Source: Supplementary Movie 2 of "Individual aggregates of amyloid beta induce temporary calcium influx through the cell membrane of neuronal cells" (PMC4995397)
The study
The authors apply small, known amounts of amyloid beta 42 (Aβ42) aggregates to cultured rat astrocytes and to neurons from a nanopipette and follow intracellular calcium. Separately, they image labelled Aβ42 on glass and on artificial lipid membranes.

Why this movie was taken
It belongs to the cell-free membrane experiments; no cells are present. Aβ42 carrying a far-red dye (HiLyte 647 in the methods, Alexa 647 in the figure legend) was added to a supported bilayer of uncharged POPC lipid on glass. It is imaged by TIRF microscopy with 633 nm excitation, in one greyscale panel; bright spots are dye-labelled Aβ42. The dye bleaches under the laser, and bleaching steps are used to estimate the number of labelled peptides in a spot. Clock 0.0 to 11.9 s over 120 frames, about 0.1 s apart; this matches the recordings made after unbound Aβ42 was rinsed away. Scale bar 5 µm. The exact Aβ42 concentration for this movie is not stated.

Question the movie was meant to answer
How do the position and brightness of individual Aβ42 spots on the bilayer behave over time?

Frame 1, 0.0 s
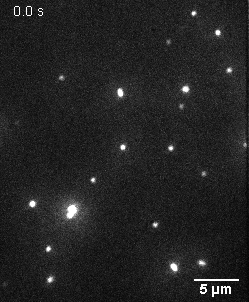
Aβ42, the aggregation-prone peptide linked to Alzheimer's disease, has bound sparsely to a supported POPC bilayer, a two-dimensional fluid of zwitterionic lipid separated from the glass by a thin water layer. With no cells or receptors present, binding can depend only on peptide, lipid and any exposed glass. TIRF excites dye only within roughly 100–200 nm of the glass, so the compact spots are Aβ42 at or very near the membrane, and the dark background fits the rinsing away of unbound peptide.

About twenty particles are scattered micrometres apart, and their brightness differs widely. Several are faint, many are intermediate, and one much brighter, two-lobed particle is probably a large aggregate or two adjoining ones. This suggests a mixed population, from one or a few labelled peptides to many, although brightness alone does not give the count. The spots are near the optical resolution limit, so their width does not measure aggregate size.

The recording tests two things. Position reports mobility: lipids in such bilayers typically diffuse at about 1 µm²/s or faster, so a freely carried peptide should shift visibly between frames, whereas an anchored one should not. Brightness should fall in discrete steps as dyes bleach, allowing peptides to be counted. A single frame cannot yet show either.

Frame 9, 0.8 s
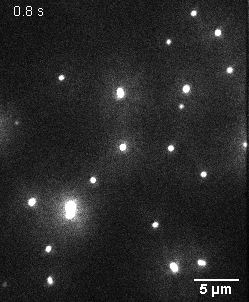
Most of the Aβ42 particles are held in place rather than carried by the fluid lipid: they keep their positions for 0.8 s, during which free diffusion at 1 µm²/s would typically take them almost 2 µm. They may be pinned at bilayer defects or exposed glass, or be large enough to touch several sites; the images cannot distinguish these.

A few particles move locally. In the brightest pair, one lobe stays put while the other swings around it, separating by just over 1 µm at 0.3 s and then overlapping again. This suggests either two neighbouring particles, one confined, or one aggregate with a flexibly tethered part. The particle beside it shifts by about 0.2 µm, and the one nearest the bottom changes orientation, like loosely attached aggregates jostled by thermal motion.

Nearly all particles brighten together, with no clear new arrivals. A rise in excitation or a focus change explains this better than peptide addition, so step counting cannot start here.

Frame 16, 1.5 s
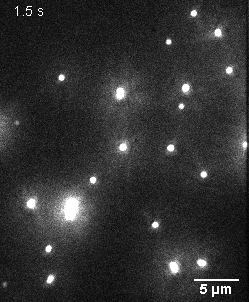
The mobile Aβ42 particles behave as tethered rather than diffusing: over 0.7 s they jiggle back and forth, but their excursions do not add up to net travel. The particle beside the brightest pair again wanders only about 0.2 µm, one in the upper right wobbles slightly less, and the lowest elongated particle tilts from nearly upright to almost sideways by 1.4 s and partly back. Thermal motion around one or a few attachment points probably explains this, with the rest of the aggregate free to pivot. Most other particles stay fixed.

The brightest pair remains overlapped, briefly leaning over at 1.3 s, without repeating its earlier wide separation. Its two parts are therefore still confined together, though one flexible aggregate and two close neighbours both remain possible.

Many particles and their surrounding glow brighten further, so excitation or focus has probably not settled. No particle disappears or shows a clear bleaching step, and the display-saturated ones could hide small losses.

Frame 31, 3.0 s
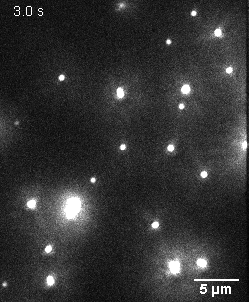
An Aβ42 aggregate that is not bound makes a first brief visit near the top edge, and one is back there at the end of this interval. A compact spot appears for a single frame at 2.3 s, is replaced by a broad, faint glow at 2.4 s and is lost; at 2.9 s a spot shows at the edge about 5 µm away, and by 3.0 s it is a brighter, smeared patch. Compact spot then glow is what an aggregate rising out of focus would give, and the smear suggests motion within the exposure. It was perhaps left in solution after rinsing or released from elsewhere, and the two sightings need not be the same aggregate.

The established particles stay anchored, now for 3 s. The lowest elongated one keeps pivoting, upright by 2.2 s, strongly tilted at 2.8 s and upright again at 3.0 s, which supports a flexible attachment. The brightest pair still rocks without separating.

Brightness now diverges by region. The haze around two neighbouring particles near the centre has been falling since about 1.5–2 s and their cores fade, while the haze at the lower right is still rising. Bleaching would give abrupt, independent, one-way drops, so an uneven, shifting excitation field is more likely, although bleaching hidden within the fading is possible. The earlier brightening probably had the same cause; peptide counts remain unsafe.

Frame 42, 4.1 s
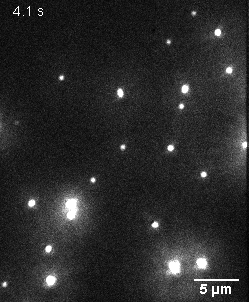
The Aβ42 aggregate at the top edge does not bind; it passes through. It moves inward as a bent streak at 3.1 s, is compact about 3 µm on at 3.2 s, spreads into a faint glow 4–5 µm wide at 3.3–3.4 s, is compact again about 4.6 µm from its 3.2 s position at 3.5 s, shifts by about 1 µm per frame until 3.7 s, jumps almost 3 µm by 3.8 s and is lost by 3.9 s. Read as one aggregate, its frame-to-frame steps average about 12 µm²/s, too fast for lipid-bound peptide but right for a particle some tens of nanometres across in water. It is therefore probably diffusing in solution, in and out of focus and of the evanescent field, though more than one aggregate could contribute. Some Aβ42 thus remained unbound after rinsing.

Bound particles stay anchored. The lowest one tilts until 3.6 s, then looks round at 4.1 s, perhaps tipping end-on. The brightest pair dims, revealing two lobes still side by side.

Many upper and central particles fade along with their haze, while the lower-right pair stays bright, so uneven excitation still explains the broad trend. It does not explain one of the two faint upper particles, which falls to just over half its fluorescence between 4.0 and 4.1 s without moving or sharing the drop with other particles: a step expected when a dye, or a few, bleach.

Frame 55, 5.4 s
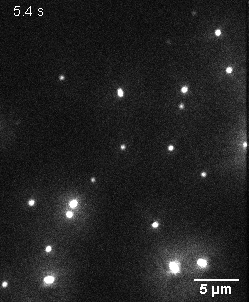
The smallest Aβ42 particles are now losing fluorescence where they sit, quickly and one at a time, so bleaching or blinking of their dyes is a stronger candidate than before. Of the two faint upper particles, about 4 µm apart, one falls by about 60% between 4.3 and 4.7 s and the other by about 60% between 5.0 and 5.2 s; the very dim far-left particle drops to about a fifth in a single frame at 4.9 s, and the lower member of the close upper-right pair loses about a fifth at 5.2 s. The two upper particles leave dim remnants at unchanged positions, which argues against whole particles detaching. The other particles typically dim by less than a tenth during each drop. A slower decline of many particles and their haze runs underneath, so excitation is probably still changing, and larger aggregates may hide similar losses behind display saturation.

The brightest pair rocks together and apart, merging at 4.8 s and showing two distinct particles by 5.4 s. Their roughly 1.2 µm spacing is about the same as at 4.1 s, so the clear gap now partly reflects dimming. Two particles, at least one confined, fit well, but an unseen tether remains possible. The lowest aggregate is upright at 4.8 s and sideways at 5.4 s; its anchor still permits rotation without travel.

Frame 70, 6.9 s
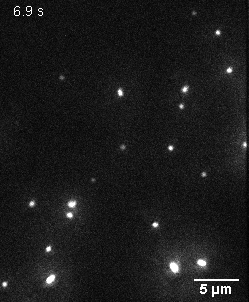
Small Aβ42 particles are losing fluorescence at separate times while staying bound, which strengthens the case for bleaching of a few dyes. The faint central particle weakens by 5.6 s. The upper-left one loses about a third in one frame at 5.8 s, holds that level, and falls again at about 6.6 s. One on the right loses almost half between 6.2 and 6.5 s and then holds its new level, and one of the two faint upper remnants sinks into background by about 6.6 s. The drop-and-hold pattern is the signature of dye loss rather than of drifting excitation. The other remnant remains and becomes slightly brighter, so its earlier loss was not purely irreversible bleaching; blinking or changing excitation may contribute. Surrounding haze also falls slowly, so peptide counts still need traces corrected for excitation.

The brightest pair merges at 5.6 s and is separate again by 6.4 s. Its lower member barely moves while the upper one wanders by about 0.6 µm, returning near its starting place at 6.9 s. A fixed particle beside a tethered one now seems likely, though a shared tether is not excluded. The lowest aggregate keeps turning, from sideways through upright to diagonal, without leaving its site.

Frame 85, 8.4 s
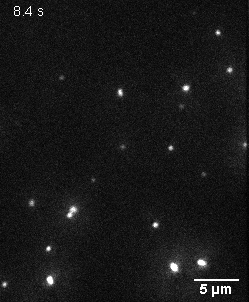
Dye loss now looks like the main cause of dimming in the smaller Aβ42 particles. The lower member of the close upper-right pair loses two thirds of its fluorescence between 6.9 and 8.1 s, pausing near two thirds and near half on the way, while its neighbour, less than 2 µm away, dims by only about a fifth. An excitation pattern that had so far dimmed whole regions would hardly separate the two so strongly. The pauses suggest that several dyes, or small groups of them, are lost in succession. The last faint upper remnant, steady for about two seconds, drops to roughly half at about 8.1 s and nearly vanishes. Another particle on the right weakens more gradually. None of them shifts before fading, so gradual unbinding is unlikely, though final detachment of the remnant is possible.

The brightest pair supports a fixed particle beside a tethered one: the lower stays put while the upper swings in, overlaps at 7.9 s, sits about 1 µm away at 8.2 s and is back against it at 8.4 s. The lowest aggregate still pivots on its anchor.

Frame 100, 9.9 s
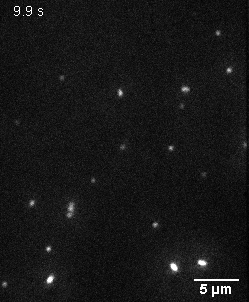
The tethered Aβ42 keeps sampling a confined area while its anchors hold. In the brightest pair, the upper particle smears at 8.9 s as it moves within the exposure, sits about 1.2 µm from its nearly stationary partner at 9.2 s, is back against it by 9.4 s, and stretches away again at 9.9 s. Repeated returns to this limit favour a tether over lipid-borne diffusion. The upper-right wobbler changes shape from frame to frame, slightly elongated at 8.5 s, round at 8.9–9.2 s and clearly elongated by 9.9 s, probably because it turns on its attachment or moves within the exposure.

Dye loss continues in place. The particle right of centre loses about 40% in one frame at 8.9 s and then holds its level, and the top remnant vanishes by about 8.5 s. Yet the faint particle up and right of the pair brightens slightly, so varying excitation still contributes. A very dim particle at the far left, visible at 0.0 s, brightest at about 1–3 s and nearly lost at 4.9 s, shines again at the same site from about 8.8 s; dye blinking, known for cyanine dyes of this kind (PMC10788918), fits better than new binding.

A broad, weak glow also spreads over the upper left between about 9.3 and 9.9 s while darker areas elsewhere stay level, probably from unbound Aβ42 out of focus above the membrane.

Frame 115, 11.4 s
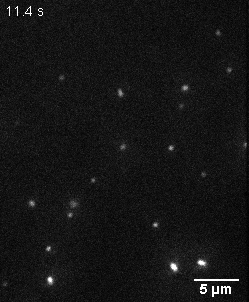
An Aβ42 aggregate comes down from solution, comes close to the surface and leaves, showing that an approach to POPC does not guarantee binding. It is a broad, faint glow 3–5 µm wide at 10.0–10.1 s, contracts to a bright compact core with an off-centre halo for one frame at 10.2 s, broadens again at 10.3 s, lies about 5 µm from its closest approach at 10.4 s, tightens partly at 10.5 s, then drifts back as a wide glow and is lost after 10.8 s. The change from glow to core and back fits sinking into focus and rising out of it, so some excitation reaches beyond the evanescent field. If it is one aggregate, its steps average about 10 µm²/s, again too fast for bound peptide. At 10.2 s it outshines most anchored particles, so failure to bind is not a matter of being too small.

The tethered pair member still swings, overlapping its partner at 10.9 s and lying blurred about 1.3 µm away at 11.4 s. The upper-right wobbler is compact again by 10.2 s, so its elongated shape was reorientation or motion, not exposure of parts by dimming.

The two upper-right edge particles and the lower-left edge one fade in place, fitting continued bleaching. The far-left spot flickers, plain at 10.8 s and weak at 11.4 s, at an unchanged site.

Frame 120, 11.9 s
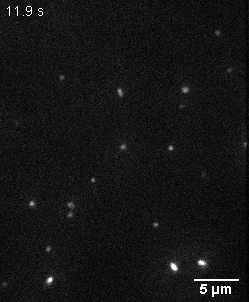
The Aβ42 particles end the recording still anchored, while some lose fluorescence in place. The faint particle on the right holds its level until 11.6 s, then falls to about half by 11.9 s; the dim lower member of the close upper-right pair drops by about a third at 11.7 s, and the particle below the tethered pair weakens by about a quarter. These quick, unshifted losses fit bleaching of a few dyes, and the traces that remain make release less likely. The central particles and the wobbler beside the pair hold their levels, so the excitation as a whole has not dropped. The fixed member of the pair dips for one frame at 11.7 s and recovers, a flicker rather than a loss.

The tethered member stays just over 1 µm from its partner, sharpening as its motion within each exposure lessens. The lowest aggregate turns from upright to nearly sideways at 11.8 s, then diagonal, and the upper-right wobbler shifts about 0.2 µm.

Over 12 s, bound Aβ42 therefore pivots or wanders locally but shows no sustained lateral travel; most particles keep their positions to within about 20 nm. What anchors it remains unknown, and peptide counts require intensity traces from unsaturated data.

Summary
Aβ42 bound to this cell-free POPC bilayer behaves as separate, anchored aggregates. About twenty particles of very different brightness are present at 0.0 s. Most keep their positions to within about 20 nm for 11.9 s, although diffusion at the rate of lipids, 2–3 µm²/s in a comparable supported bilayer (PMC4704007), would carry them about 10 µm. Some move locally: the lowest aggregate pivots repeatedly, two others wobble by about 0.2 µm, and one of the brightest pair swings up to about 1.3 µm from its nearly fixed partner, returning repeatedly, probably on a tether. Visitors at 2.3, 2.9–3.8 and 10.0–10.8 s move at roughly 10 µm²/s, sharpen and blur as they come and go, and do not bind.

Many particles first brighten, the haze peaking at about 1.5–2 s around the centre and upper left and at 3–4 s toward the bottom, probably through changing excitation or focus. Smaller ones then lose fluorescence at different times, often in drops lasting one to three frames followed by a plateau, most readily by dye bleaching; of two faint upper particles, one is gone by about 6.7 s and the other by 8.5 s.

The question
The movie answers the position part clearly. Bound Aβ42 stays at its sites, with only confined wandering or rotation in a few particles. It answers the brightness part partly. Fluorescence rises and falls region by region, and on top of this single particles step down without moving, as at 4.1 s and 5.0–5.2 s in one upper particle, 6.2–6.5 s in one on the right and 8.9 s in the one right of centre. These steps fit loss of one or a few dyes. Recoveries show that other factors contribute: the central particle brightens between 9.9 and 11.9 s, and the dim far-left one nearly disappears at 4.9 s and returns from about 8.8 s, which suggests blinking. Display saturation hides the early steps and changing excitation alters their size, so the movie shows steps but does not give full peptide counts, and it does not identify the anchors.

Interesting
First, one of the brightest pair repeatedly wanders and returns. From 5.4 s on its typical displacement is 0.28 µm after 0.1 s but levels off near 0.4 µm after half a second, as for confined motion. A long flexible fibril, a lipid tether or a small membrane corral could confine it. Confinement is nearly certain, its cause is not; labelling the lipid and imaging the same site by atomic force microscopy could separate these.

Second, elongated aggregates differ in rotational freedom. The lowest one takes almost every orientation, whereas the bright lower-right and upper-central ones keep nearly the same one throughout. This may reflect single-point versus multi-point attachment; I am fairly sure of the difference, less of the cause. Polarised TIRF or high-speed tracking could test it.

Third, visitors come and go while established particles stay, and the one at 10.2 s outshines most bound particles, so a large aggregate can come close without sticking. Binding may need rare sites, such as bilayer defects, or particular aggregate types. This is tentative, from three brief sightings, two of which may be one aggregate. Measuring binding against deliberately varied defect density, with photobleaching recovery to confirm lipid fluidity, would test it.

